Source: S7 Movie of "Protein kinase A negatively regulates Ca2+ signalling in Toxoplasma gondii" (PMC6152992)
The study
The authors deplete the kinase PKAc1 in Toxoplasma tachyzoites, using a promoter switched off by anhydrotetracycline (ATc), and test its role in parasite calcium signalling, motility, invasion and egress.

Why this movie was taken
It is a control. The parasites are the parental strain (Δku80/TATi), whose PKAc1 gene is not under the ATc-controlled promoter, treated with ATc. They were spun onto a layer of cultured host cells (human foreskin fibroblasts or mouse embryonic fibroblasts; which one is not stated for this movie). The parasites express GCaMP6 (green, brighter when cytosolic calcium rises) and mCherry (red, reference for the green/red ratio), so strong green plus red looks yellow. Fluorescence is overlaid on the transmitted light image, in one panel. Confocal, typically five z-sections over 5 µm, about 1.3 s per frame. The printed clock runs from -73 to 527 s, relative to a reference time chosen by the authors. Scale bar length not stated.

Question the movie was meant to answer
Does the calcium signal of a parasite change over its encounter with a host cell, and if so when and how?

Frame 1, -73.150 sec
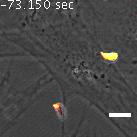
Toxoplasma tachyzoites are crescent-shaped obligate intracellular parasites that must glide to a host cell, push in apical end first and seal themselves in a vacuole. From other work, release of calcium from internal stores drives micronemes to secrete adhesins and activates the actin-myosin motor that powers gliding and entry. Once inside, the parasite no longer needs this motile programme, so calcium would be expected to fall. PKAc1 is a candidate for that off-switch. In this parental strain ATc does not target the PKAc1 gene, so the movie should show the normal course of calcium with the kinase present.

Two parasites lie among spread fibroblasts, whose thin processes and granular cytoplasm show in transmitted light. The one over the thin cytoplasm near the granular region has strong GCaMP6 along most of its elongated, tapered body, suggesting that its cytosolic calcium is already high, as in a parasite primed to move or invade. The second, beside a thin host-cell edge, has weaker GCaMP6 relative to mCherry, consistent with lower calcium, though its signal is confined to one end and it may be tilted out of the focal planes. A single frame cannot show whether either is gliding, nor whether it is still outside; neither shows an obvious vacuole or entry constriction.

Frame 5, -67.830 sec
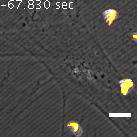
The parasites are in the search phase, outside the cells and with calcium high, but much of their travel is probably drift rather than gliding. The strongly GCaMP6-positive tachyzoite covers about two of its own body lengths in 5.3 s at a steady pace while the fibroblasts stay put. A gliding tachyzoite advances along its long axis, apical end first; this one moves 50 to 75 degrees off its axis and turns as it goes, as a cell tumbling in the medium would. A newcomer travels at nearly the same speed and heading, also off its axis, so a current left by adding the parasites explains the movement best, though active motility may add to it.

The initially weaker parasite crosses the thin host-cell edge as its GCaMP6 roughly doubles relative to mCherry within about 3 s, first at one end, then along more of the body. Probably stored calcium is being released, priming microneme secretion and motility, although tilting into focus may exaggerate the gain. A fourth parasite at the field's edge is GCaMP6-bright but hardly moves, so it has probably attached. None shows an entry constriction; calcium is therefore high before penetration.

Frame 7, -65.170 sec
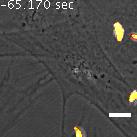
The tachyzoites still outside and moving keep cytosolic calcium high, while the one that is already held in place begins to lower it. The newcomer covers nearly one body length in 2.7 s, still some 45 degrees off its long axis while that axis swings round, so the current probably carries it with any gliding added on top. Its GCaMP6 fills the body, consistent with a parasite primed for microneme secretion and actin-myosin motility. With the display near saturation, smaller oscillations would be hidden.

The other two moving parasites are leaving the field on the same general heading, also with strong GCaMP6. The fourth stays in place beside the passing newcomer, so it resists the flow and is probably attached to the host surface. Its GCaMP6 drops by about a third relative to mCherry during this interval, leaving an mCherry-dominated rim. Part of its body is out of view, so a change in tilt could contribute, but this may be the start of the expected switch-off. No entry constriction is resolved on any parasite.

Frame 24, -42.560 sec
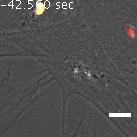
The population now splits into two calcium states: travelling tachyzoites keep calcium high, while the attached parasite completes its fall. At the right margin GCaMP6 goes from about half the mCherry signal to none by about -58 s, so the whole decline since about -69 s took some 10 s. Its mCherry stays strong, so loss of focus is unlikely. The parasite swings its long axis round as the signal falls, then holds its place. Probably calcium is being pumped back into stores or out of the cell.

It may also be entering. At about -60 to -56 s only one end keeps the bright, refractile look of a cell in medium, while the rest is already dull, and by about -50 s that bright end has mostly faded. Host cytoplasm surrounding the parasite from its leading end back would do this. Part of the body was out of view at first and no constriction is resolved, so entry is only likely.

The newcomer passes it and leaves the field with GCaMP6 still high, so the fall is specific to that one cell rather than bleaching. Another strongly GCaMP6-positive tachyzoite then arrives on the same general heading, over the upper fibroblast.

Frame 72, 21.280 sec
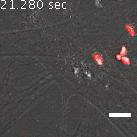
The tachyzoite that crossed the upper fibroblast switches its calcium off just as it appears to start entering the host cell. Until about 0 s it keeps GCaMP6 high but travels at nearly the same average speed and heading as a clump of joined, low-calcium parasites, so the current probably carries both. It then halts and curls beside the host granules, swings its axis round, and from about 10 s advances along its own long axis away from its earlier course, while the clump keeps drifting. That is the best sign of active motility in this cell.

GCaMP6 collapses between 10.6 and 14.6 s, from about three quarters of the mCherry signal to a tenth, with mCherry unchanged. From about 16 s the parasite's leading end loses the refractile brightness of a cell in medium. The boundary between dull and bright parts stays at one spot while the body slides past it, and about half the body is dull by 21 s. A parasite passing through a fixed moving junction would look like this, so penetration is likely, with the calcium fall at or just before its start. The constriction itself is too small to resolve. The parasite at the margin keeps low calcium.

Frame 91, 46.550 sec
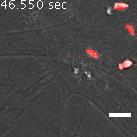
The tachyzoite by the granular region probably completes its entry and then stops, with calcium already low. It advances about 0.4 body length, mostly in the first 4 s and along its own axis. The refractile part shrinks from about half the body to a last bright spot at the trailing tip, which is almost gone by about 27 s. The bright part disappears at the same spot as before, as expected if the rear is passing through a fixed junction into host cytoplasm. From about 15 to 27 s this makes an entry of some 12 s; in other work wild-type tachyzoites penetrate fibroblasts in 20 to 30 s [PMC3954763], so the earliest part may be hidden. The parasite then creeps almost to a stop while its axis turns and its body lengthens again. GCaMP6 does not return, so the fall was no brief dip.

The clump keeps bright bodies and a dark rim, so its neighbours outside do not fade with it. The clump tumbles and its arms appear to close together without a GCaMP6 rise, probably passively. Another mCherry-dominated parasite drifts in near a loose particle moving similarly. Low calcium is thus not specific to invaded parasites; the informative signal is the within-cell fall. The marginal parasite remains still and low.

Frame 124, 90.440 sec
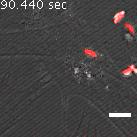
The tachyzoite by the granular region has settled into a stable low-calcium state: its GCaMP6 has not rebounded about 75 s after the fall, and its body shifts by only a small fraction of its length. The marginal parasite also stays low and shifts about a tenth of its length. Probably calcium re-uptake or extrusion now keeps pace with leak, leaving microneme secretion and motility off, which fits PKAc1-dependent restraint but does not test it here.

Both stay anchored while the loose particle drifts past the marginal parasite and the refractile newcomer turns through a large angle as it wanders slowly. That newcomer and the clump have low GCaMP6, bright bodies and dark rims, so they are probably loose, tumbling passively outside the cells. The two anchored parasites lack that refractile look, as expected of parasites inside host cytoplasm, though no vacuole membrane is resolved.

The clump again shows spread arms, so their earlier closing was probably just a change of viewing angle.

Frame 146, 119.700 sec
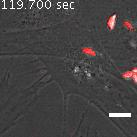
The tachyzoite by the granular region keeps its calcium low, with no GCaMP6 rebound about 105 s after the fall. It shifts by only a small fraction of its length and holds its orientation, so its motility programme has probably stayed off. Brief spikes between frames or below the display range would be missed.

The marginal parasite stays low and creeps a little over a tenth of its length. Its mCherry looks dimmer and patchier at the end while the other parasite's does not, so tilt or a local change in depth is likelier than a general focus shift. The thin margin of the lower host cell begins to draw back in the same direction, so the host may be moving this parasite.

The refractile newcomer rocks back and forth through a large angle while creeping less than half a body length, and the clump keeps turning over. Neither shows a GCaMP6 rise, so both are probably loosely held and moved by the medium rather than gliding. The clump now shows several bodies meeting at one end, like sister tachyzoites still joined at their basal ends after division, although sticking together is also possible.

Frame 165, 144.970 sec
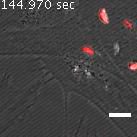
The tachyzoite by the granular region keeps its calcium low, about 135 s after the GCaMP6 fall began, without a visible rebound, shape change or travel. This is a sustained shutdown, probably with calcium clearance balancing leak and microneme secretion no longer stimulated. The marginal parasite is equally low and again creeps about a tenth of its length. Its mCherry dims gradually by roughly a fifth, which the other parasite's does not. Tilting or sinking out of the confocal sections would explain that better than loss of its contents.

The host cell's thin margin keeps drawing back, and its granules begin to follow slightly in the same direction as the marginal parasite. The host is therefore probably carrying this parasite rather than the parasite gliding.

The loose parasites keep moving without a clear GCaMP6 rise. The refractile newcomer shifts about half a body length or more and swings its axis, then partly swings back, far slower than the earlier travel. The clump turns and slides mostly out of view, while an unlabelled particle tumbles past the anchored pair. These objects move in different directions, so local jostling or weak attachment explains them better than one uniform current.

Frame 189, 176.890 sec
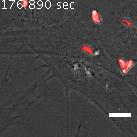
The tachyzoite by the granular region keeps its low-calcium, non-motile state about 165 s after the GCaMP6 fall began. The unlabelled particle drifts up to one end of it by about 171 s, yet the parasite neither moves off nor shows a GCaMP6 rise. The particle may lie above it, so this says little about the parasite's own position.

The marginal parasite also stays low, its mCherry still patchy, and creeps another tenth of its length while turning slightly. The lower host cell's margin and granules move the same way as both parasites. A host cell drawing in its edge would carry along parasites lodged in it, so this slow shift is better read as host movement than as gliding.

The loose parasites also remain low in calcium; their pale look is refraction in transmitted light rather than GCaMP6. The refractile newcomer creeps about half a body length while its axis swings over and back, again suggesting weak attachment. The clump turns as it re-enters and opens into a V of two tachyzoites joined at one end, strengthening the reading of sisters still linked basally after division, though a further body could be hidden. Another mCherry-dominated parasite lingers at the field's edge.

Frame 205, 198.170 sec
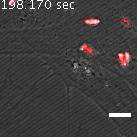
The tachyzoite by the granular region remains calcium-low and stationary about 185 s after its GCaMP6 fall began. The particle that had reached one end now appears to pass along its body and emerges at the opposite end by 198 s. The parasite is neither displaced nor shows a GCaMP6 rise; the pale spot moving along it is probably the refractile particle, not a local calcium signal. Passage over the parasite would fit a cell lying flat or embedded in the host, but overlap in projection cannot prove entry.

The marginal parasite keeps its low GCaMP6 and creeps about a tenth of its length, still in the direction in which the host cell's margin is drawing back. The refractile newcomer swings its axis, most quickly between about 188 and 192 s, with little travel, and the paired tachyzoites shift slowly as their arms come nearly parallel while one end stays joined. This probably reflects loose attachment and passive turning, since neither shows a clear calcium rise.

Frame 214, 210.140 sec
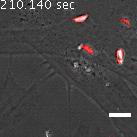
The tachyzoite by the granular region keeps its calcium low and its motility off, now about 200 s after the GCaMP6 fall began. Its body holds position and orientation while the refractile particle lingers at one end. The particle drew clear of the mCherry signal from about 203 s without displacing the parasite or triggering a calcium rise, which supports its being a separate object rather than a local calcium signal. The marginal parasite also stays low and in place.

The paired tachyzoites keep one end together as their V opens slightly, then narrows between about 203 and 209 s to the outline of a single body. They are probably rolling about their long axis until one hides the other, which fits a joined pair turning passively. The refractile newcomer shifts about two-thirds of a body length, fastest at first, while its crescent rocks. Slow gliding cannot be excluded, but without a clear GCaMP6 rise, loose attachment and jostling explain it better.

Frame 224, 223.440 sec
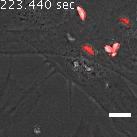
The tachyzoite by the granular region keeps its motility and calcium signalling off, now about 210 s after its GCaMP6 fall began. The refractile particle at its end drifts nearly a body length away, changing shape as it tumbles, and the parasite is neither dragged nor stirred into a calcium rise. The two were therefore not firmly joined. The marginal parasite stays low and creeps about a tenth of its length, in the same direction as the retreating host margin.

The joined parasites roll open, close briefly near 214 s, then spread into two arms with a third, smaller lobe at their junction. My reading of them as only a pair was therefore probably incomplete: the lobe could be a third tachyzoite seen nearly end-on, or a residual body, the leftover cytoplasm that links sisters after division. The refractile newcomer turns about a right angle in one direction while shifting roughly half a body length. That could be weak gliding, but without a clear GCaMP6 rise, passive pivoting on a loose attachment remains likelier.

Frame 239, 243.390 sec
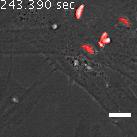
The tachyzoite by the granular region keeps its calcium low and its motility off, about 230 s after the GCaMP6 fall began. The marginal parasite is equally still and low. Meanwhile the joined parasites and two unlabelled particles all drift on a similar heading, the lower particle more than two parasite lengths in 20 s, so a slow current is probably carrying loose material. This revises my earlier preference for local jostling. The two low-calcium cells are not displaced, which shows firm anchorage, as expected of the entry suggested earlier.

The joined parasites turn as a unit, their two arms and smaller lobe staying together throughout, so the lobe is part of the group, a third tachyzoite or a residual body. The refractile newcomer swings one way, back, then on past its starting angle by 243 s, with little travel. That reversal, with no clear GCaMP6 rise, favours passive pivoting on a loose attachment over weak gliding.

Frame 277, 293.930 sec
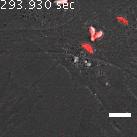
The tachyzoite by the granular region keeps its calcium low about 280 s after the GCaMP6 fall began, and the marginal parasite stays equally low. The lower host cell is visibly drawing in: its thin margin has moved by roughly a parasite length since about 100 s, the process hanging from it has thinned almost to nothing, and its granules follow by a smaller amount. Both parasites shift slightly the same way. The amounts differ from place to place, so this is host-cell movement rather than stage drift, and it fits parasites lodged in or on the cell. Contraction of the host's cytoskeleton or loss of its adhesions could cause it. The coloured speck among the granules lies apart from the parasite and is probably autofluorescent or refractile host material, not a calcium signal.

The loose parasites travel farther: the refractile newcomer swings round and moves more than a body length, mostly out of view, while the joined group drifts nearly a body length the same way without a GCaMP6 rise, so a weak current remains likely. The group's arms close near 260 s, then spread as it turns, while the lobe stays short at their junction. A third tachyzoite should probably lengthen in some views, so a residual body now seems likelier.

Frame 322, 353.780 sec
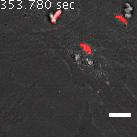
The tachyzoite by the granular region keeps its calcium low and its motility off, about 340 s after the GCaMP6 fall began, and the marginal parasite behaves the same way. The lower host cell's margin stops drawing back by about 330 s, having moved rather more than a parasite length, and both parasites nearly stop shifting as well. That shared timing supports the host having carried them. Nearby host granules shift slightly on toward the first parasite, so the cytoplasm is also rearranging locally. An unlabelled, refractile clump drifts in beside the marginal parasite without a visible GCaMP6 response.

The joined parasites drift steadily about two and a half body lengths, on the same general heading as that clump, which supports a weak current. They roll through an end-on view, reopen into a V, then close. The lobe stays short at their junction, again favouring a residual body. One arm loses its mCherry near 334 s while its outline remains, probably because it tilts out of the confocal sections rather than losing its contents.

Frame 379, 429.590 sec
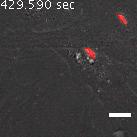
The tachyzoite by the granular region still has low calcium, about 420 s after its GCaMP6 fall began, but it is slowly changing position within the host cell's landscape. It creeps about 0.4 body length toward the host granules, mostly before about 392 s, and ends almost touching them. The granules and the marginal parasite barely shift, so stage drift does not explain this, and the host margin has stopped drawing back. At less than a hundredth of a body length per second, under a tenth of its approach speed, and without a visible GCaMP6 rise, renewed gliding is unlikely. The host cytoskeleton is probably carrying it. In other work, host microtubules and their motors draw young vacuoles toward the cell centre, but no vacuole is resolved here.

The marginal parasite keeps low calcium and its position, turning by about 20 degrees, while the unlabelled clump passes against one end and leaves. The joined parasites also reopen into a V and drift out of view by about 379 s, again as loose material in a weak current would.

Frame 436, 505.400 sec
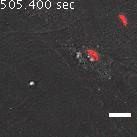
The tachyzoite by the granular region stays calcium-low about 495 s after its GCaMP6 fall began, and its creep toward the host granules has almost stalled. It now shifts only about a fifth of a body length, along the granules rather than farther into them, while its axis rocks over and partly back. Its concave side ends close against a granule that itself moves slightly, so host cytoplasm is probably jostling a non-motile parasite. This weakens the idea of steady transport toward the cell centre that I raised in the last note. The marginal parasite also keeps its place with low calcium.

An unlabelled body about as long as a tachyzoite drifts steadily some six parasite lengths across the host layer, tumbling between a rod and a compact refractile spot. It could be debris or a parasite above the confocal sections. Its travel shows the weak current persists, while both low-calcium cells stay anchored, as expected of parasites inside the host.

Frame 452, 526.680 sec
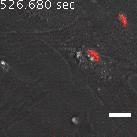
The tachyzoite by the granular region ends the movie still calcium-low and non-motile, about 515 s after its GCaMP6 fall began, and the marginal parasite does the same. Both keep their place and nearly their orientation. Their mCherry turns patchy together and partly recovers between frames, more likely slight focus change or noise than a change in the cells.

The unlabelled body lengthens into a tachyzoite-sized rod again, so the compact spot was an end-on or tilted view. It slows after about 520 s near the field's edge, perhaps catching on the host surface. A second unlabelled body enters and travels about one and a half parasite lengths in 7 s on a similar heading, which supports a weak current past two anchored cells.

Overall, one parasite shows high calcium during its approach, a single fall over about 4 s at the apparent start of entry, and no visible rebound. Entry is inferred from the refractile outline being lost from the leading end back past a fixed spot; no junction or vacuole was resolved. The course fits a PKAc1-dependent shut-off, but testing the kinase needs the depleted strain.

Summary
Toxoplasma tachyzoites must reach a host cell, enter, and then stop moving. In other work, stored calcium released into the cytosol drives microneme secretion and motility, and PKAc1 dampens calcium after invasion [PMC8683080]. From -73 to about 0 s, GCaMP6-bright parasites crossed the fibroblasts. Several moved well off their long axes, and the best-followed one matched the average speed and heading of a low-calcium clump, so a current probably carried much of this travel.

Two parasites switched to low calcium. The marginal one lost GCaMP6 between about -69 and -58 s. The other halted near the host granules around 0 s, turned, lost GCaMP6 between 10.6 and 14.6 s, and advanced along its own axis. From about 16 to 27 s its refractile look disappeared from the leading end back, always at the same spot, as expected of a cell passing through a fixed junction. It then stopped. Neither rebounded by 527 s.

Over minutes both crept: the marginal parasite moved nearly a body length between 47 and 294 s. The lower host cell drew in its margin the same way from about 100 to 330 s, so the host probably carried them. Loose, calcium-low parasites drifted past.

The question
Yes. GCaMP6 is high while the parasite is outside, falls once, and then stays low. In the best case, the parasite near the granules, it drops from about three quarters to a tenth of mCherry in 4 s, at or just before the apparent start of entry, and is absent at 46.6, 176.9, 293.9 and 526.7 s. The marginal parasite falls over about 10 s and probably enters too, but it was partly out of view.

No junction or vacuole is resolved, so entry is inferred from the lost refractile outline. Low calcium in loose parasites shows it is not a marker of entry, and display saturation hides smaller oscillations. As a control, the movie fits shut-off with PKAc1 present. In the study's matching movie of the ATc-treated PKAc1 knockdown, one parasite stays GCaMP6-bright for more than 400 s after the clock's zero, which links the shut-off to the kinase.

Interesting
1. The lower host cell retracts its thin margin by more than a parasite length between about 100 and 330 s, and its granules move about two-thirds of a parasite length. Invasion, light exposure or normal edge retraction could cause it. Confidence is high for the retraction, low for its cause. Test with uninfected cells under the same light.

2. The host granules and the settled parasite come together. The gap is more than a body length at 46.6 and 176.9 s, smaller at 293.9 s, and nearly closed at 526.7 s: first the granules advance with the retracting cell, then the parasite moves toward them. Host organelles may be recruited, or the cytoplasm may simply rearrange. Confidence is high for the approach, low for recruitment. Test with organelle markers and nocodazole.

3. Tachyzoites stay joined at one end (V shapes at 176.9 and 293.9 s), with low GCaMP6 and passive tumbling. Sisters linked by a residual body may be unable to mount the motile programme, or may be damaged. Confidence is moderate for the linkage, low for the cause. Test with a basal-end marker, a viability dye and a calcium ionophore.

4. Calcium falls before most of the body appears to enter, so formation of the junction, rather than completed entry, may trigger the shut-off. Confidence is low, from one cell. Test with a moving-junction marker (RON proteins) alongside GCaMP6.

